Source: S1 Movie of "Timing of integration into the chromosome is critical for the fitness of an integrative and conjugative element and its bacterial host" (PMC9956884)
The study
The authors use Bacillus subtilis to study what happens in a new host cell after it receives ICEBs1, a mobile DNA element that passes between cells by conjugation and can integrate into the chromosome. They test the role of xis, the element's gene for excisionase, which is needed for excision from the chromosome.

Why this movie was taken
It follows single cells after mating with an element lacking xis. Donors (SAM472) carry ICEBs1 Δxis with constitutive mNeongreen in the element, and have xis supplied from elsewhere in their chromosome; recipients (SAM271) lack ICEBs1 and constitutively express mApple. They were mated for 4 h, then put on nutrient-rich agarose pads with erythromycin and lincomycin, which prevent donor growth; recipients and transconjugants are resistant. Donors appear pale yellow, recipients red, and transconjugants (recipients that received the element, so both markers) orange or bright yellow. Fluorescence is overlaid on a grey image of the cells. Single panel, 13 frames; printed clock 00:00 to 03:00, read as hours:minutes (about 15 min per frame). Scale bar 5 µm.

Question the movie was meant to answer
What is the fate of individual transconjugants over the observation period, compared with the donors and recipients around them?

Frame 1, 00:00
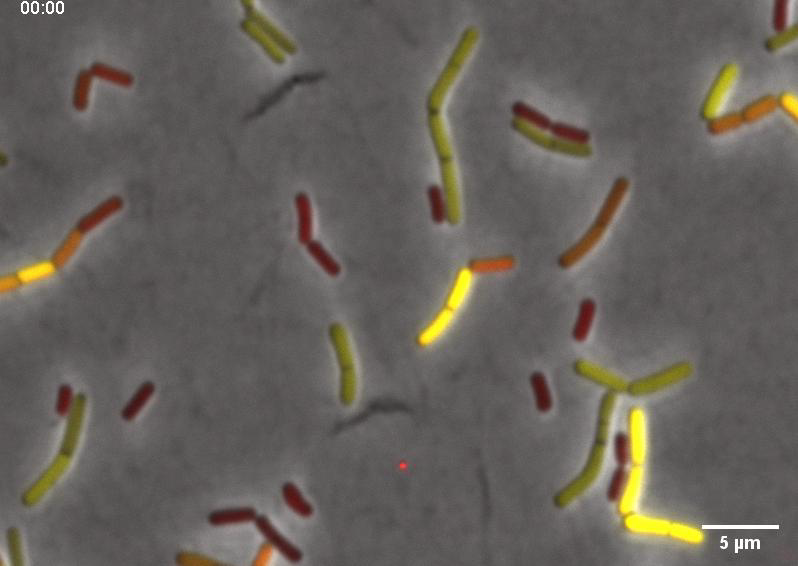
ICEBs1 normally sits in the *B. subtilis* chromosome. When induced, its integrase and excisionase (Xis) cut it out as a circle, which can replicate by rolling circle and send one DNA strand through a conjugation channel into a neighbour. There the strand is made double-stranded, expresses element genes, may replicate, and integrates. Here the donors supply Xis from elsewhere in their chromosome, so the Δxis element can leave them, but a new host receives no xis. The movie asks what becomes of such hosts.

Mating has already happened, as all three populations are present. Most donors carry modest mNeongreen, many in chains of unseparated cells; one donor beside the upper-right transconjugants is nearly twice as bright. Recipients show only mApple and are mostly short single or paired rods. Transconjugants carry both markers, but unequally: in the central chain, two cells have more mNeongreen than even the brightest donor, while the attached cell is still dominated by mApple. Because the mNeongreen gene travels on the element, the brightest cells probably hold many replicating copies, and dimmer ones fewer copies or a more recent arrival. Dim cells could also have inherited the protein from an ancestor without keeping the element. All three types look intact, with smooth outlines; one frame cannot show who is growing.

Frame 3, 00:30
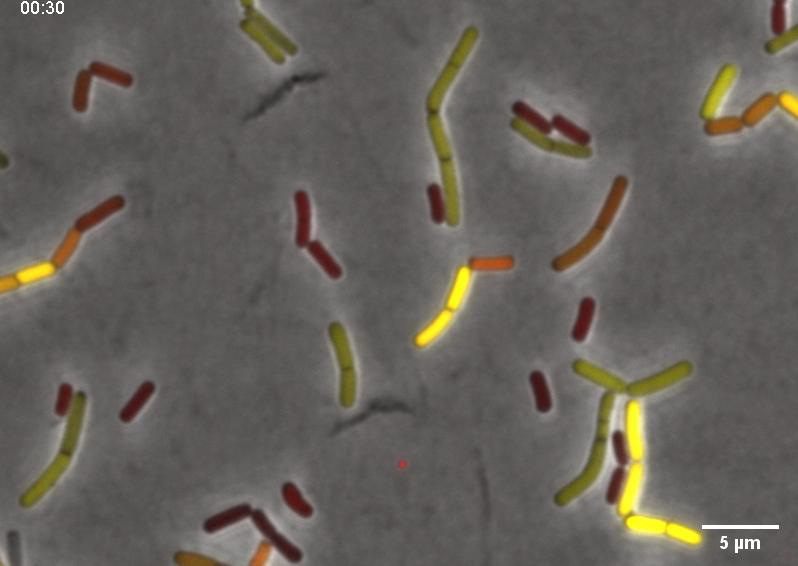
Recipients and most transconjugants are beginning to grow slowly, while donors barely change, as expected if the antibiotics are blocking donor protein synthesis. Over 30 min the central recipient pair and the long dim transconjugant pair both lengthen by only about 7–8%, far less than a doubling. Resistant cells are probably still adjusting from mating to the pad. Sisters also begin to separate in both groups: two recipients lying against a donor splay apart at their shared pole, and two weakly mNeongreen-positive transconjugants near the upper right bend at their common septum. Carrying the element therefore does not immediately stop daughters from parting, although the septum between that pair was already in place at the start.

One donor at the lower left edge loses its mNeongreen within the first 15 min but leaves a grey rod behind. Such abrupt loss suggests its envelope became leaky and cytoplasmic protein escaped; bleaching would not single out one cell. The other donors keep their signal, so they are mostly arrested rather than lysed.

The brightest transconjugants keep high mNeongreen, but one is not growing: a cell in the chain beside the donor cluster becomes roughly a tenth shorter between 00:15 and 00:30 while its protein stays inside. It has probably lost turgor, the first sign of trouble in a cell carrying the element.

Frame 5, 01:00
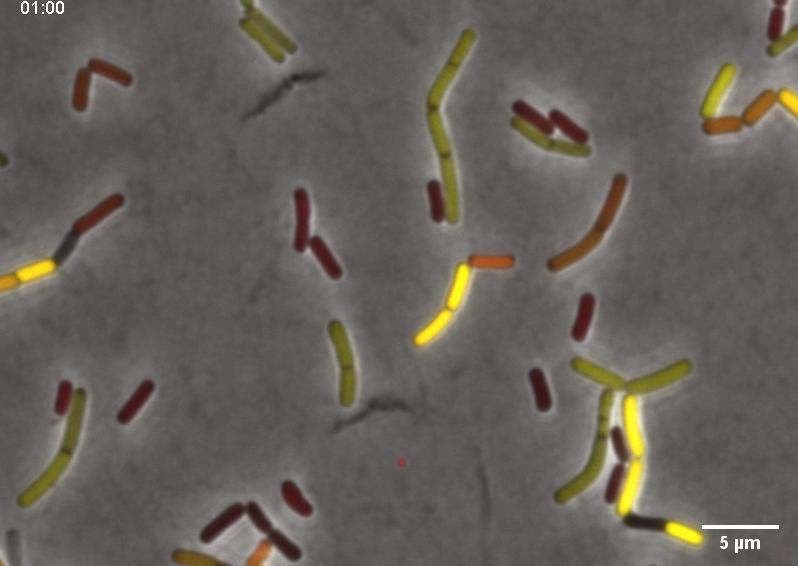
Two transconjugants now lose envelope integrity. By 00:45 a very bright cell in the chain beside the donor cluster, the one that had shortened by 00:30, has lost both mNeongreen and mApple, and by 01:00 a dimmer cell in the left-edge chain has done the same without shortening visibly first. Each leaves a dark or grey rod, so cytoplasmic protein probably leaked out through a failed membrane while the wall held its shape. Loss of the element alone would have spared mApple. Their chain neighbours stay fluorescent, so septa separate them and each cell fails on its own. The dimmer victim shows that high mNeongreen is not required.

Recipients show no such loss and extend modestly, while donors stay nearly static. The failures therefore point to the element, though two cells are few. Without Xis, the element may integrate early and irreversibly while its replication is still on, damaging the chromosome. Conjugation machinery stressing the envelope is another possibility. This movie cannot distinguish them, but activating an ICEBs1 that can excise does not normally kill its host (PMC11841131), which makes the machinery alone less likely.

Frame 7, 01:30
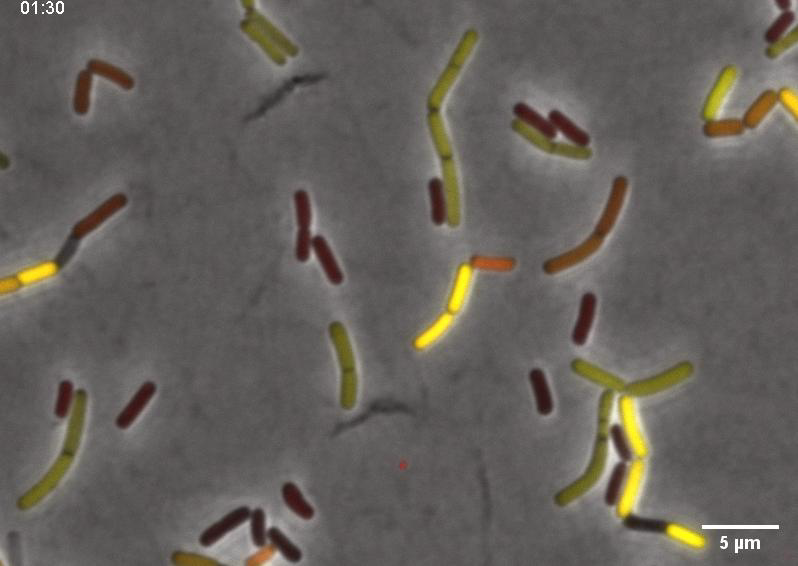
Recipients are now completing cell division, while no further transconjugant fails. The upper cell of the central recipient pair pinches at its middle by 01:15 and is two short, kinked daughters by 01:30. In the recipient group at the lower edge, two joined sisters also hinge apart at their shared pole, which in *B. subtilis* happens when autolysins cut the septal wall between daughters. Growth remains slow, but the cell cycle is clearly running in cells without the element.

Surviving transconjugants still make some wall: the long dim pair extends by about 4%, and the brightest chain bows outward where it is held between neighbours, probably through slight elongation. None of them places a visible new septum or starts a new separation. That may reflect stalled division, but the interval is too short to tell. The two cells that failed remain rod-shaped ghosts, so their walls outlast their membranes, and their attached sisters stay fluorescent. Failure is therefore staggered from cell to cell. Donors remain arrested.

mApple weakens in all cells, including recipients that never met the element, probably from bleaching and growth. A shift of a transconjugant toward mNeongreen therefore does not by itself show new expression.

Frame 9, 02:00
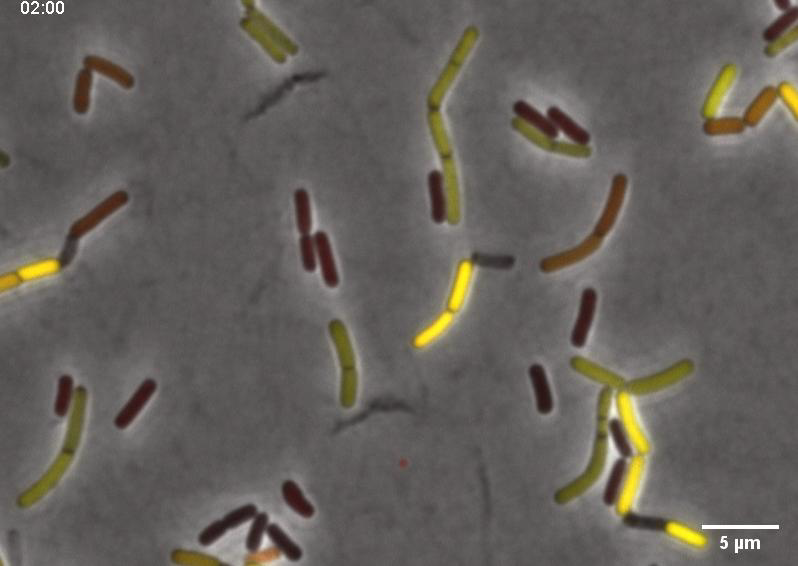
A third transconjugant loses envelope integrity: the mApple-dominated cell at the end of the central chain is intact at 01:30, but by 01:45 has lost both markers and is a dark rod. By 02:00 that rod looks slightly paler, probably because more of its dense contents have leaked out. Collapse within one frame interval suggests sudden membrane failure rather than a gradual decline in protein synthesis.

Its two sisters, with far more mNeongreen, survive, which strengthens the view that reporter level does not predict which cell fails. mNeongreen accumulates with time and copy number, whereas death may depend on a separate event, such as element replication after integration. *B. subtilis* chains can pass ICEBs1 from cell to cell (cited in PMC9578413), but this cell's mNeongreen had not been rising, so a very late arrival is not evident. The upper-left pair offers a better candidate: one of its two cells has about doubled its weak mNeongreen since the start, while its sister's has stayed flat.

Recipients keep growing: the central daughters now slide side by side, the recipient beside the long donor chain lengthens by about 13%, and one at the lower edge constricts at mid-cell. Surviving transconjugants extend by less, without new separation, and donors remain static.

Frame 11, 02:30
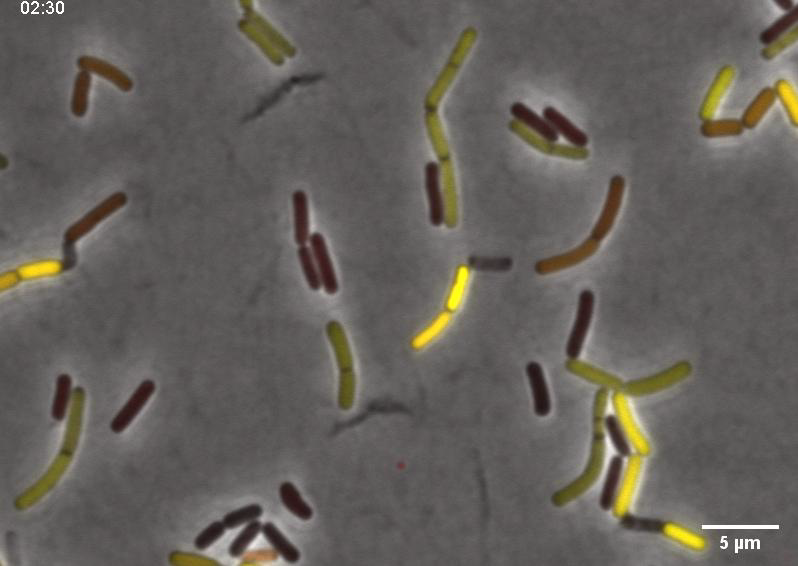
Recipients keep elongating and dividing, and no transconjugant newly loses its fluorescence, but one of the brightest appears to be failing. The recipient beside the long donor chain lengthens by just over 20%, the smaller central daughter also extends, and the constricting lower-edge recipient has become two cells hinged at their shared pole. Donors stay arrested. Transconjugants are not uniformly stalled: the long dim pair is now barely extending, whereas the upper-left cell that is gaining mNeongreen and the dim end cell of the left chain each lengthen by about a tenth.

In the central transconjugant chain, the upper cell becomes about a tenth shorter between 02:15 and 02:30, and its mNeongreen turns brighter and uneven while other bright cells fade slowly. Shrinkage that concentrates the protein means the membrane is still retaining it, so the cell has probably lost water and turgor first. A bright cell in the chain beside the donor cluster also shortened just before it died. The attached sister dims only gradually, like the other bright survivors, so its slight shift toward mApple is not evidence of losing the element.

The ghost in the left-edge chain kinks between its living neighbours. The dim neighbour is probably pushing on a wall that no longer has turgor to stiffen it. This supports the earlier reading of membrane failure with the wall left behind.

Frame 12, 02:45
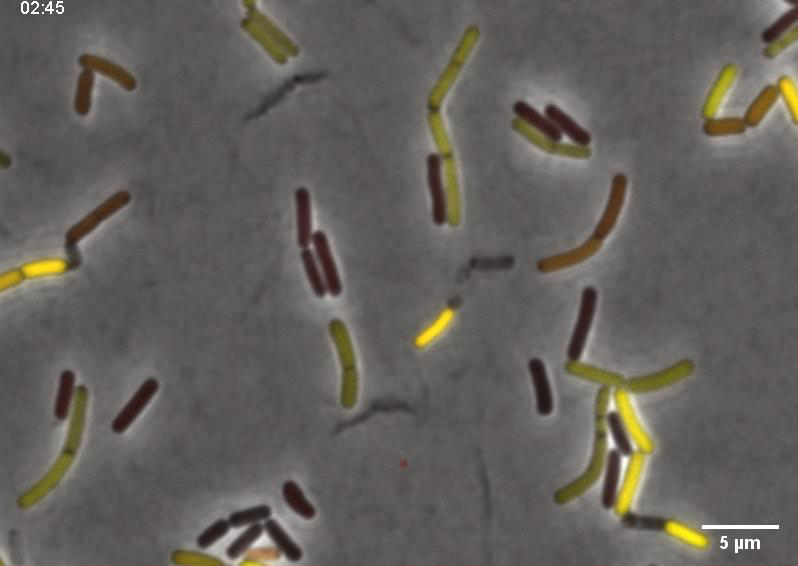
A fourth transconjugant dies, and this time its wall fails too. The upper, brightest cell of the central chain loses both markers between 02:30 and 02:45, leaving only a pale scrap against the earlier ghost and a small dark remnant on its sister's pole. Its shortening and brighter, uneven fluorescence at 02:30 now look like an early stage of collapse, as in the first victim. The earlier victims kept their rod shape, so here autolysins probably cut the wall once the membrane failed, or the wall itself gave way under turgor. Two strongly and two weakly mNeongreen-positive transconjugants have now failed, so reporter level still does not predict death.

The surviving sister stays strongly mNeongreen-positive and essentially unchanged from 02:30, so its septum held while the neighbouring cell broke up. That chain has gone from three living cells to one. Recipients are now extending at their fastest, by about 10% in 15 min in the quickest cells, and none lyses. Donors remain static and have lost only the one cell that failed at the start, so death among cells resistant to the drugs still tracks with having received the element.

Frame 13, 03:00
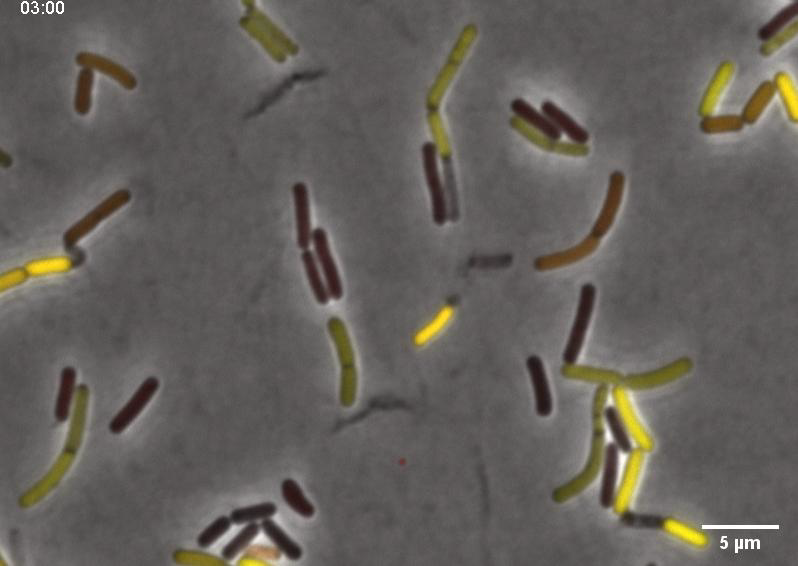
A donor now dies: the end cell of the long donor chain, intact at 02:45, loses its mNeongreen by 03:00 and leaves a pale, straight rod. Its membrane probably failed while the wall held, and the septum spared the next cell, which stays fluorescent. The recipient lying against it is unharmed and lengthens by about 15%. With the donor lost in the first 15 min, this shows that donors also die occasionally, perhaps from prolonged translation block or from their own active element.

No further transconjugant fails, while the ghost in the left-edge chain crumples into a tight bend between its neighbours. Over three hours, four transconjugants have lysed. The survivors differ: the long dim pair extended by about 25% but slowed progressively, the left chain's dim end cell gained about a third, and the upper-left cell whose mNeongreen roughly tripled gained nearly half. None completed a clear new division. Recipients also vary, from little growth to more than a doubling in length, but several divided and none visibly lysed. Because both resist the drugs, the lysis still implicates the acquired element. The mechanism, probably integration while replication continues without Xis to excise the element, remains inferred; an *xis*⁺ comparison is needed.

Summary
ICEBs1 entered recipients by conjugation from donors that supplied Xis themselves, so the new hosts carried the element but no xis. After this, donors stayed nearly static under antibiotics, and two lost fluorescence (by 00:15 and between 02:45 and 03:00). Recipients elongated at uneven rates. The one beside the long donor chain reached about 2.2 times its starting length, others grew by a third or less, the central pair's upper cell divided by 01:30, and lower-edge cells divided by 02:30. None visibly lysed.

Four transconjugants collapsed by 00:45, 01:00, 01:45 and 02:45. Each lost mNeongreen and mApple together within a frame interval, indicating membrane failure rather than element loss. The first and fourth became roughly a tenth shorter in the frame before they died, while still holding their protein. Three left rod-shaped walls at first, whereas the fourth almost disappeared. Attached sisters survived, so septa kept each failure local. Other transconjugants persisted. The long dim pair extended by about 25% but slowed, while fast recipients sped up; two other weakly mNeongreen-positive cells gained a third to a half. An upper-right pair hinged at its shared septum by 00:30, probably late splitting of an older septum; no transconjugant clearly completed a new division.

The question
Transconjugants have mixed fates: some die abruptly, while most visible ones remain fluorescent and extend little or modestly. Recipients on the same pad grow and divide without visible lysis, and donors mainly stay arrested, with two losses. The deaths show in comparisons of 00:00 with 01:00, 01:00 with 02:00, and 02:30 with 03:00.

The movie answers the question partly. It clearly shows that transconjugants can die, but numbers are small, growth overlaps with slow recipients, and three hours does not establish survivors' fate. Alone, it cannot attribute death to missing xis. The study's companion movies support that link in a different setting: when the element was activated in established hosts, most Δxis cells in view lysed within three hours, whereas cells with the wild-type element kept growing and dividing without visible lysis. An *xis*⁺ mating would be the direct comparison. Replication of an element that cannot excise remains a plausible inferred mechanism.

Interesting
1. Two victims shrank before losing their protein, and wall fate differed afterwards. Three walls initially persisted, one almost vanished by 02:45, and the left-chain ghost crumpled by 03:00. Turgor loss may precede membrane failure, with autolysins or neighbours' pushing deciding what remains. The shortening is clear in two of four deaths, its cause uncertain; faster imaging with membrane and wall dyes plus autolysin mutants could test it.

2. In the upper-left pair, initially dominated by mApple, one cell's mNeongreen roughly tripled as it lengthened by nearly half, while its sister's stayed flat and it barely grew. Because mApple faded everywhere, including in recipients, only the first cell shows a real gain. It may be expressing a recently acquired element. I am confident in the gain, less in its cause. Separate calibrated channels and a labelled element locus could test this.

3. Death is staggered among attached sisters and spans strong and weak mNeongreen levels. Integration timing or copy number could set each cell's fate. Resident prophages are a less likely trigger: a companion movie shows cells lysing after activation of a non-excising element, in a strain used to exclude SPβ, PBSX and skin. Staggering is certain, but independence from reporter level is tentative with four deaths. Tracking the element locus with a DNA-damage reporter, and using replication-defective elements, could test this.

